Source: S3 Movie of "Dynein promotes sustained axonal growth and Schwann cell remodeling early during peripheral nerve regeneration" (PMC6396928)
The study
The authors use a laser to cut ventral motor nerves in live zebrafish larvae at 5 days post-fertilization, then film the nerves to test what the motor proteins kinesin-1 and dynein do in regeneration.

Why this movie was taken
It shows a motor nerve in a dync1h1 -/- larva, which lacks the dynein heavy chain, after transection; a companion movie shows wild type. Single greyscale panel. The marker is not stated for this movie; the paper labels spinal motor nerves with Tg(mnx1:GFP), so the bright signal is probably motor axons. Image stacks were compressed into maximum intensity projections. The methods give one image every 15 min from about 7 to 16 h post-transection for this type of analysis, but the printed clock runs from 547 to 1327 min, so the interval here is unsure. Clock zero is probably the transection, but this is not stated. Yellow arrowheads were added by the authors; their meaning is not given. No scale bar is visible.

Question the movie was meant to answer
How do cut motor axons behave over time in a larva lacking dynein heavy chain, and how far, if at all, do they grow?

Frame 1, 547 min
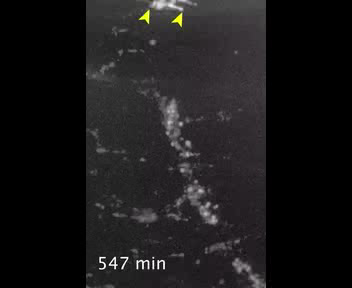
In this larva, motor neurons in the spinal cord, probably just beyond the dorsal edge of the field, send bundled axons ventrally to the trunk muscle. An axon depends on its cell body. Kinesins carry supplies outward along microtubules, while dynein carries organelles, receptors and injury signals back. In other neurons, dynein also helps organise axonal microtubules and push them into the growth cone. After a cut, the attached stump normally sprouts and regrows along the old path, guided by Schwann cells, which are unlabelled here, while the severed part breaks down (Wallerian degeneration). The experiment asks whether stumps can do this without dynein heavy chain, although some maternal dynein may persist.

At 547 min, about nine hours after the cut if the clock starts there, the severed axons have already fragmented: the old nerve path and its side branches into muscle are strings of separate beads and clumps. Some round bodies could be debris taken up by phagocytes. The surviving axons are probably the bright, continuous group at the dorsal edge, whose short, thin processes lie near the arrowheads. No continuous axon bridges the dark gap to the degenerating nerve, so regrowth into the distal path is not yet visible. One frame cannot show whether these tips are growing, stalled or retracting.

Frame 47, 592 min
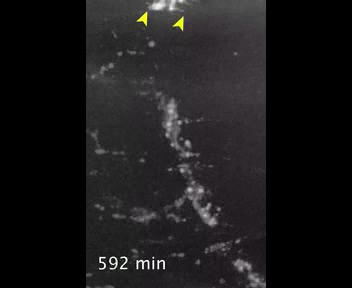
The stump's axons stay active at their tips but gain no ground over these 45 minutes. The fine processes at the dorsal edge change shape and direction from one 15-minute time point to the next, yet none enters the gap. The authors' arrowheads shift with these processes, so they probably mark growing or probing tips. This weakens the idea of a completely inert stump: without dynein heavy chain, actin-driven protrusion can probably still occur. It is not yet a sign of failure either, because in wild-type larvae sprouts also extend and retract from about 9 hours after the cut, and one settles into growth across the gap only at around 11 hours (PMC6008306). The field also cuts off most of the stump.

The severed axons' debris changes little. A faint cluster at the far end of one side branch and part of another cluster near the stump vanish together after the first time point, while most beads along the main nerve path stay in place. Loss in two distant places at once fits a small change in imaged depth or tissue position at least as well as phagocytosis, so it does not yet show clearance.

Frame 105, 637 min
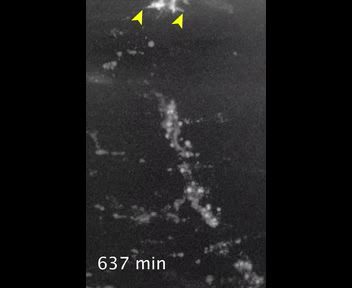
The stump's axons extend slightly here but still do not regrow down the nerve path. The process by the right arrowhead forks at 622 min, sending a short branch ventrally. By 637 min a fine ventral tuft has also sprouted from the middle of the stump, and one thin process lengthens sideways beside the left arrowhead. Several tips can therefore protrude at once without dynein heavy chain, perhaps with residual maternal dynein, and some hold an extension for several time points. What is missing so far is sustained ventral advance: every ventral probe is short, and no axon crosses the gap.

The severed axons' debris thins slightly along the lower side branch. At 637 min, several distant places change together: the upper-branch bead string looks like a compact clump, and the speckled cluster at the far end of the side branch, unseen since 547 min, is back in the same place. Its return argues against lasting clearance and for a shift in imaged depth or tissue, although phagocytes carrying debris are not excluded. The main debris column stays in place.

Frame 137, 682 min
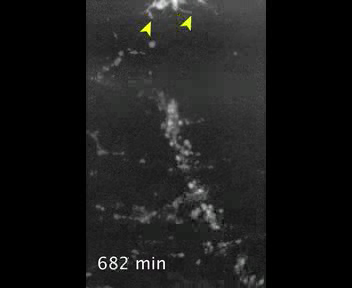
The stump's axons are cycling between retraction and extension rather than committing to growth. Their processes are shorter at 667 min, then reach out together by 682 min. The left-arrowhead process bends ventrally at the near edge of the gap, the right-arrowhead process runs sideways, and a third, unmarked process makes the longest reach so far, running well beyond the right arrowhead and dipping ventrally at its tip. Actin-based protrusion therefore still works with dynein heavy chain lost, and a tip can cover a long distance within one time point. Wild-type sprouts also extend and retract before one stabilises (PMC6008306), so cycling alone is not a defect. Whether any of these probes is consolidated will be more telling. No axon crosses the gap.

The severed axons change abruptly after 667 min. The lower main debris column, stable until then, rearranges within one time point: its beads separate, a gap opens and a clump lies to one side. A phagocyte pulling debris apart could do this, as could muscle movement.

The upper-branch clump is a bead string again by 652 min, and the side-branch cluster seen at 637 min is gone, so both were probably transient shifts in depth or tissue.

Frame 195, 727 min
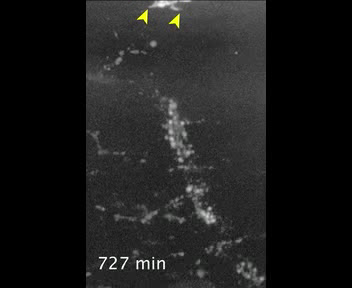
The stump's axons lose ground here, and the long extension of 682 min does not last. By 697 min that process has shortened and points more ventrally into the gap, and by 712 min it is gone while the others are shorter. By 727 min the stump's visible edge has drawn dorsally while the debris stays put, which argues against whole-field drift, though local movement of the cord or stump could contribute. At about 12 hours, wild-type nerves usually have a stabilised pioneer axon starting across the gap (PMC6008306), so the absence of one here begins to look abnormal. Without dynein heavy chain, these tips still protrude but do not keep what they gain, consistent with probes that microtubules fail to stabilise, though no microtubules are labelled.

The severed axons' debris keeps reorganising more than it disappears. The lower column's scattered beads spread further at 697 min, then gather into a compact column by 712 min, so the earlier gap was not lasting clearance. Farther ventrally, a clump becomes a ring of beads, and a round body appears by 727 min. Phagocytes moving debris could explain this, as could shifting muscle.

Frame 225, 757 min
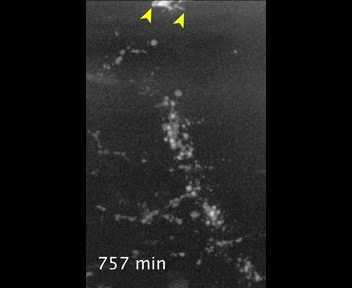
The stump's axons keep remodelling their tips without advancing. The right-arrowhead process is faint at 742 min, but by 757 min short, forked processes extend sideways there, while the stump's left end has become blunter. New protrusions still form as others are lost, so the retraction at 727 min was not a final collapse. None enters the gap, which fits continued probing without consolidation in the absence of dynein heavy chain.

The severed axons' debris changes little until 742 min, then rearranges by 757 min. The lower column splits as material linking the branch point to the ventral clump disappears, and the farther ventral ring becomes a narrower cluster. Round bodies appear beside the lower column and at the top of the upper one, while the one near the ventral edge vanishes. Nearby side-branch beads hold position, arguing against whole-field drift. Phagocytes that have engulfed labelled debris could be moving through, though local tissue or depth shifts remain possible; the earlier column gap closed again, so this one may not be lasting clearance.

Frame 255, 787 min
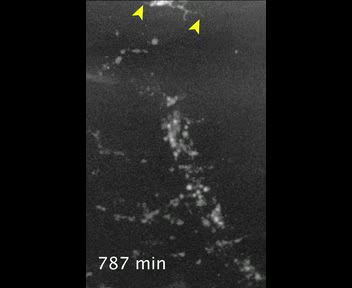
The stump's axons make another long outgrowth here, but like the one at 682 min it leads away from the old nerve path. Between 757 and 772 min, one process shoots out sideways and slightly ventrally as a long, straight thread. By 787 min it has reorganised: a short branch turns ventrally into the gap, while a thinner one still reaches toward the right arrowhead. A faint process also appears at the stump's opposite end. A second long reach within 15 minutes shows that speed of extension is not what these tips lack. Elongation without dynein heavy chain could draw on actin protrusion, kinesin-driven transport or residual maternal dynein; holding a direction may be the harder step. In the wild-type companion a thin axon is already crossing the gap by about this time. Whether the ventral branch lasts will test whether this larva is merely late.

Among the severed axons, debris refills the lower gap by 772 min, so that gap was not clearance. By 787 min, round beads gather at the branch point, and the round body atop the upper column is gone beside a newly compact cluster. Mobile phagocytes or shifting tissue could explain this.

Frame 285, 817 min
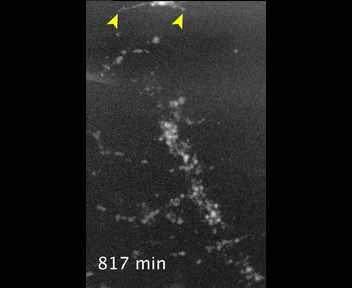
The stump's axons fail the test set at 787 min: the ventral branch does not last. By 802 min it and the long thread have withdrawn to a stub, which remains short at 817 min. Meanwhile, the faint process at the opposite end lengthens over two time points into a long, thin, slightly forked process. Growth at one end alongside loss at the other suggests that tips are controlled locally, perhaps competing for limited supplies. Elongation thus remains possible without dynein heavy chain, but it again runs sideways. Poor stabilisation or poor steering could explain this, and neither microtubules nor Schwann cells are labelled.

The severed axons' debris gathers into a hooked mass by 802 min, then spreads by 817 min into a nearly continuous beaded column reaching the branch point. This is not regrowth, because the beads do not connect to the stump. Phagocytes may be redistributing fragments, or tissue may be shifting locally, since side-branch beads stay put.

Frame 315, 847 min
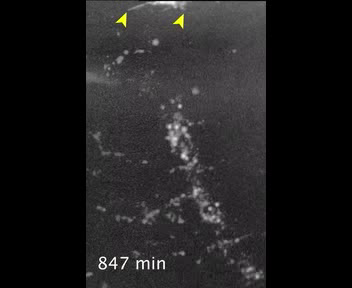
The stump's axons fail to keep their latest gain too. By 832 min the long process at the left arrowhead has bent sharply dorsally at its tip, away from the gap, and by 847 min the bent end is gone and a shorter, straight process remains. The opposite end fades at 832 min, then puts out a short, blunt tuft by 847 min. Both ends therefore still protrude without dynein heavy chain, but the turn followed by withdrawal suggests poor steering as well as poor stabilisation. This end-to-end alternation again fits local control, though competition for supplies remains a guess. No axon enters the gap.

Among the severed axons, a round body appears apart from the top of the main column by 832 min and stays there at 847 min, while the clump below it broadens and then lengthens again. In the lower column, beads form a ring around a dark centre holding one bright bead, perhaps debris packed inside a phagocyte, whose outline is unlabelled. Debris is again rearranged more than removed.

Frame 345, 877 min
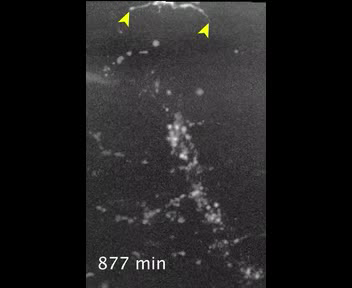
The stump's axons send out another long extension, this time from the end near the right arrowhead. That end carries only short, forked processes at 862 min, but by 877 min a long process arches sideways and bends ventrally at its thin tip, at the near edge of the gap. As at 682 and 772 min, one tip covers a long distance within a single time point, so elongation itself is clearly possible without dynein heavy chain. The opposite process curls dorsally at its tip by 862 min, then straightens and shortens slightly. Both ends still carry long processes at 877 min, so any competition for limited supplies is not all-or-none. The new tip lies well to one side of the old nerve path, so steering still looks poor; whether it persists is the next test.

Among the severed axons, loose beads atop the main column disappear by 862 min as a cluster appears farther dorsally, then elongates by 877 min. A phagocyte may be carrying debris dorsally, though individual beads cannot be tracked. The lower column's ring closes into a compact clump, so any packing around a cell was temporary.

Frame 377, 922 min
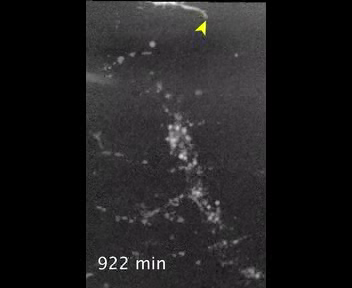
The stump's axons lose one extension but hold the other, so the process that bent ventrally at 877 min partly passes its test. Its end forks by 892 min, and the ventral tips withdraw by 907 min, leaving a straighter shaft. By 922 min that shaft looks thicker and its blunt tip turns ventrally again, though no farther than at 877 min. Surviving 45 minutes suggests that some consolidation is possible without dynein heavy chain, perhaps as microtubules or more axons enter the shaft. The blunt tip could be a growth cone or a stalled swelling.

The opposite process shortens by 892 min and is gone by 907 min, with only a faint wisp at that end by 922 min. Loss at one end while the other thickens makes competition for supplies plausible again, but does not show it.

The severed axons' debris is mostly stable. One round body beside the upper column dims by 922 min, through clearance or a shift in depth, while most of the column still awaits removal.

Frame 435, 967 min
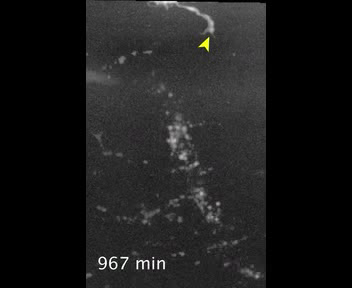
The stump's axons now make their first sustained ventral advance. At 937 min the surviving extension tapers to a thin, ventrally pointing tip. By 952 min it has pushed into the gap with a branched end, and by 967 min the shaft is thick to its tip, which splays into short processes like a growth cone. This favours a growth cone over the stalled swelling considered at 922 min. A thin lead followed by thickening suggests consolidation, probably as microtubules and cytoplasm fill the shaft or follower axons join it. The earlier idea that probes generally fail to stabilise without dynein heavy chain was therefore too strong, although residual maternal dynein could contribute. The tip still lies to one side of the old path and has not reached the debris.

Among the severed axons, the round body near the dorsal side branch dims by 937 min and is gone by 952 min, while the one beside the upper column disappears by 937 min. Phagocytes may have left or digested them; most debris remains.

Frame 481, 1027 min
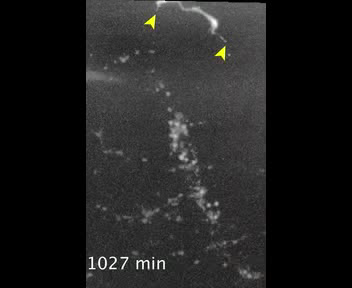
The stump's leading axon makes one more ventral probe, then holds its position as its tip keeps splitting and reorganising. By 982 min it has divided into a blunt knob and a thin process curving farther into the gap. At 997 min the branches outline a small loop ending in a swollen tip, which narrows to a taper by 1012 min. By 1027 min a fine thread reaches out again, but no farther ventrally than the process at 982 min and slightly farther from the old path.

The shaft up to the bend persists, supporting consolidation there. Beyond the bend it has thinned, so the thickening to the tip at 967 min was only partly kept. A bright swelling now sits at the bend; without dynein, cargo brought outward may accumulate there, although folded or overlapping branches would look similar. The opposite end puts out a short process at 1012 min, which becomes a faint ventral wisp by 1027 min.

The severed axons' debris stays largely in place, so clearance remains slow.

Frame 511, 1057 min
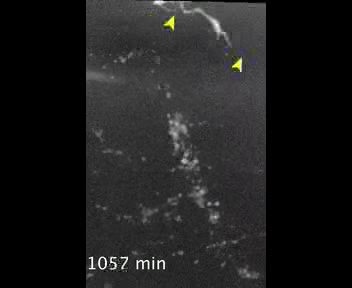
The stump's leading axon makes another ventral gain by rebuilding its tip. By 1042 min the fine thread is gone and a broad, tapering tip with a brush-like end points into the gap, as if the growth cone has pulled in one probe and spread again. By 1057 min it has forked: a short branch stops, while a longer one continues as a faint thread almost to the arrowhead, the farthest ventral reach so far, but still angled away from the old path. Only this thin thread carries the gain, so whether it lasts is open.

The swelling at the bend has drawn out along the shaft, which favours mobile cytoplasm or overlapping branches over a fixed pile-up of cargo, though cargo is unlabelled. At the opposite end, a ventral process lengthens by 1042 min but is replaced by a blunt end and a thin sideways process by 1057 min. Extension therefore continues without dynein heavy chain, but only one route is being kept.

The severed axons' main debris column changes little. Above it, the loose cluster near the gap dims to a single bead, while another small body appears near the dorsal side branch, so limited clearance and movement of debris continue.

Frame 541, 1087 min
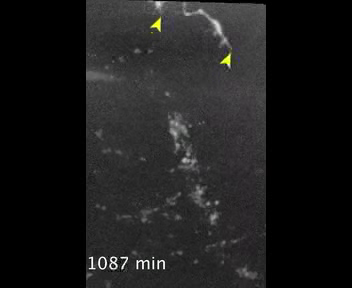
The stump's leading axon trades reach for thickness, then spreads its tip again, with no net ventral gain. By 1072 min both fork branches, including the long faint thread, are gone, leaving a single thick shaft that points straight ventrally and ends in a brush-like tip. By 1087 min that end has splayed into several short side processes, and its foremost tip angles away from the old path again. Pulling in fine probes while keeping the shaft suggests a growth cone that still remodels and consolidates without dynein heavy chain, but does not hold a heading. The more even shaft at 1072 min further weakens the idea of a fixed cargo pile-up.

At the opposite end, the sideways process gives way to short forked ventral processes, then a stub.

Among the severed axons, the dorsal side branch's bead string thins to a few beads by 1072 min and stays so, perhaps through local clearance; the main column persists.

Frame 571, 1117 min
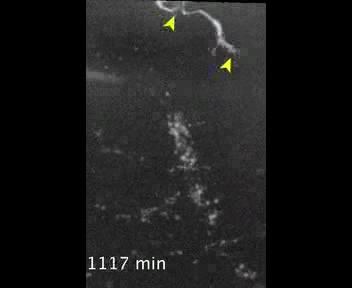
The stump's axons now extend strongly at the opposite end, while the leading growth cone rebuilds and forks. At 1102 min the opposite end has only a short stub with thin side processes. By 1117 min a thick process arches from it and meets, or overlaps in projection, the base of the leading axon. It could be a follower about to bundle with the leader, but contact and adhesion are not shown. Both ends are extended at once, which again weakens competition for supplies.

The leading axon withdraws its thin foremost tip by 1102 min, leaving a thick shaft with a splayed growth cone. By 1117 min that cone has split in two: a thick branch bends further from the old path, while a thinner one turns ventrally and slightly toward it, reaching a little beyond the 1087 min tip. Without dynein heavy chain, this axon keeps its shaft and can still aim a branch toward the old path; which branch survives will show how well it steers.

Among the severed axons, the dorsal side branch dwindles from a few beads to faint specks, supporting slow local clearance. The ventral clump opens into an arc of beads; the main column persists.

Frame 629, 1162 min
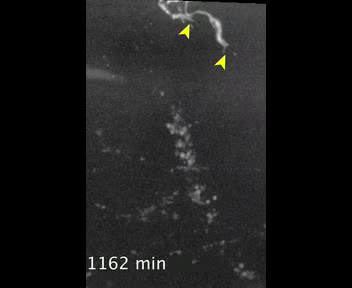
The stump's leading axon runs through another cycle of branching and pruning, with no net ventral gain. By 1132 min both branches of its forked growth cone have collapsed into a knobbly, looped end with one thin ventral process, which reaches about halfway across the gap. By 1147 min the tip has split again, sending its longest branch sideways and then dorsally, away from the old path; by 1162 min only a short ventral spike remains on a thick shaft. The branch aimed toward the old path at 1117 min was therefore not the one kept. Without dynein heavy chain, the shaft is kept while its branches are repeatedly lost.

The opposite end loses its arching process by 1132 min, so that contact did not hold. At 1147 min it sends a long, thin process beneath the leader's base, and by 1162 min a thick, splayed process meets or overlaps that base again, keeping the follower idea open.

Among the severed axons, the upper column loosens into separate beads, redistributed more than cleared.

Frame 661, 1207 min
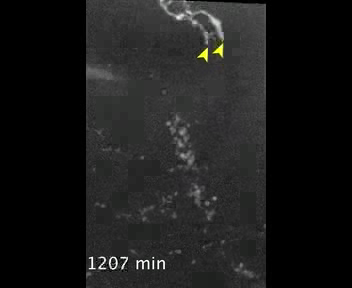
The stump's second process now advances ventrally step by step, while the leading axon loses a little ground. By 1177 min the leader has pulled in its ventral spike and ends bluntly, and the other end has spread into a broad, ruffled tip, probably a growth cone. By 1192 min that tip has split: one branch meets or overlaps the leader's shaft, while another points into the gap. By 1207 min the ventral branch reaches slightly beyond the leader's tip and lies nearer the old path.

The separate course weakens the idea of a follower bundling tightly along the leader, though a side contact could still have guided it. A second advance shows that outgrowth without dynein heavy chain is not confined to one favoured axon. The new shaft is thin and beaded, so whether it consolidates is untested; the leader only briefly re-extends a taper.

The severed axons' main debris column keeps its shape but dims along its length by 1207 min. A change along the whole column at once is as likely to reflect imaging depth or bleaching as clearance, and only slight thinning at its dorsal end and in the lower clump looks local.

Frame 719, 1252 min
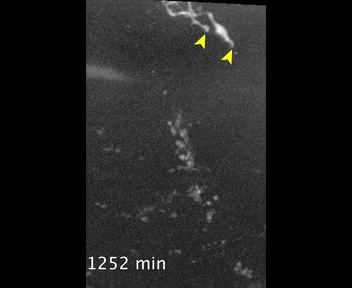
The stump's two processes swap fortunes: the leading axon advances again, while the second loses its ventral gain. At 1222 min the leader's end swells and sends out a thin ventral thread and a side spike. By 1237 min a slender process has run obliquely away from the old path, then turned sharply back toward it, its tip about halfway across the gap. By 1252 min that returning tip is gone, but the segment up to the turn remains and has thickened, with a bright swelling behind its tip. The turn lies beside a bright speck present near this place since the first time point, so it is not a piece shed by this axon; it could be an obstacle or an adhesive spot. Without dynein heavy chain, the axon can thus correct its heading briefly, but keeps the misdirected segment.

The second process is blunt by 1222 min, shrinks to a stub by 1237 min and regrows only partly, so its stepwise advance was not consolidated. Opposite changes at the two tips are compatible with competition or purely local control.

The severed axons' main debris column barely changes, so clearance remains slow.

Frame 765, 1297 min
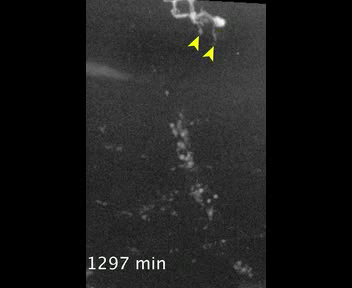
The stump's leading axon now gives up much of its long-held ventral gain. By 1267 min its misdirected segment has shrunk to a thin tail behind a bright round swelling; by 1282 min the tail is gone, and the swelling remains at 1297 min. This resembles a retraction bulb, the swollen, non-motile ending of axons that fail to regenerate (PMC4892358). Loss of dynein is a plausible cause but untested here: in cultured neurons, disrupting dynein lets myosin II contraction pull axons back (PMC4491617), and uninjured sensory axons of zebrafish dync1h1 mutants have terminal swellings rich in mitochondria (PMC5413347). A bulb does not require the mutation, however, because off-path processes in the wild-type companion also carry round bulbs for hours. The earlier view that this shaft was consolidated now looks too strong: it lasted for hours but was reversible.

The second process tapers, then sends a thin thread straight ventrally by 1282 min. By 1297 min two shorter threads are present, one apparently arising near the bulb, so probing continues. Neither crosses the gap.

The severed axons' main debris column persists, with only slight loosening of the lower clump.

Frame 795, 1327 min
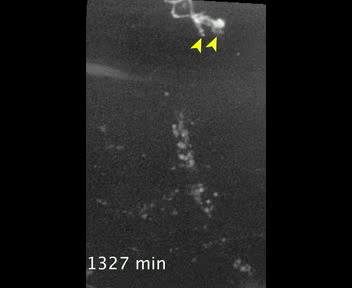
The stump's axons end the movie still remodelling their tips, with no renewed advance. By 1312 min the thread near the bulb has withdrawn, while the second process has thickened without reaching further, perhaps because cytoplasm or other branches filled it. By 1327 min a faint, short tuft has appeared just below the bulb, so this region can probably still sprout. The bulb persists for a fifth time point, consistent with a stalled or retracted ending, but its organelles and microtubules are unlabelled.

Across 13 hours without dynein heavy chain, the axons repeatedly sprouted and even advanced for hours, but none got more than about halfway across the gap, and they end about a quarter of the way. In the wild-type companion a thin axon crosses by about 800 min and several run far down the old path by 1073 min, although other wild-type processes there also go astray or end in bulbs. What this larva lacks is therefore a pioneer that finds and keeps the path, rather than sprouting itself. Defective microtubule advance, retrograde signalling or cargo recycling could each contribute.

The severed axons' main debris column persists, dimmer than at the start. Remaining debris could hinder regrowth, but the axons stall before reaching it.

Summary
Motor neurons in the spinal cord must rebuild cut axons from the stump, using outward supply and returning signals, while phagocytes normally clear the severed part. In this larva, lacking dynein heavy chain, the severed axons were already fragmented at 547 min. The stump's axons made probes that did not last until about 862 min, including long sideways reaches at 682 min (gone by 712), 772 min (gone by 802) and 817 min. One extension appeared at 877 min, persisted, and advanced ventrally from 937 to 967 min. It then kept its shaft for hours while its tip repeatedly branched, pruned and turned, mostly to one side of the old path; its finest threads reached about halfway across the gap at 1132 and 1237 min. A second process advanced by 1207 min but had shrunk by 1237 min. The leading axon retracted from 1267 min into a bright bulb, still present at 1327 min. Both processes ended farther ventrally than the stump began, about a quarter of the way across. Distal debris kept roughly its starting signal until about 880 min, then fell to about 60% by the end, though part of that fall may be bleaching or a change in imaged depth.

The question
The cut axons sprout, extend and sometimes advance for hours, but they make only a small net ventral gain, and none crosses the gap or enters the old nerve path. Frames at 547 and 757 min show short probes, 922 and 1117 min show the extension lasting and reaching into the gap off the old path, and 1327 min shows the bulb. Early probing is not itself abnormal: in wild-type larvae sprouts extend and retract from about 9 hours, a pioneer axon sets off at about 11 hours, and it crosses at around 800 min (PMC6008306). The wild-type companion fits this: a thin axon crosses by about 800 min and several run far ventrally by 1073 min. The same movie also has off-path processes, withdrawals and persistent bulbs, so these features are not unique to the mutant. The clear difference is the missing pioneer along the path. Growth is possible here, perhaps helped by maternal dynein, which is known to persist in zebrafish dync1h1 mutants (PMC2880287). The movie answers clearly how these visible axons behave, but only partly what dynein does: it is one larva, and much of the stump is outside the field.

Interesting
1. The leading axon retracts after hours of stability, leaving a persistent bulb (1267 to 1327 min). In culture, loss of dynein lets myosin II pull axons back (PMC4491617), and dync1h1 mutant sensory axons have swellings rich in mitochondria (PMC5413347), but wild-type processes in the companion also form bulbs. The retraction is clear; a link to dynein is only plausible. Imaging microtubules and mitochondria, with myosin inhibition, and counting bulbs in siblings would test it.

2. Growth is often sideways, and the axon turned a branch toward the old path at 1117 and 1237 min but kept neither. Axons may respond to cues but fail to consolidate the right branch; in culture, dynein depletion disrupts growth cone turning (PMC4491617). The tip also forms loops (997 and 1132 min), and a companion dynein-mutant movie is titled looping. Guidance could be abnormal instead, since Schwann cells are present along motor axons in dync1h1 mutants but do not wrap them (PMC3520773). Against that, a companion movie titled as wild-type axon regrowth in a dynein-mutant background shows labelled axons extending far down the nerve path by 1084 min, which suggests that the defect lies in the axons. Confidence is moderate for poor steering and for an axonal cause; restoring dynein only in motor neurons would test it.

3. Debris clears unevenly: the dorsal side branch is nearly empty by 1117 min while the main column persists, with round bodies coming and going. Phagocytes may be moving debris, or clearance may be slow in the mutant; debris looks sparser in the wild-type companion at similar clock times, but that is one nerve. Confidence is low. Labelling macrophages and quantifying debris in siblings would test this.

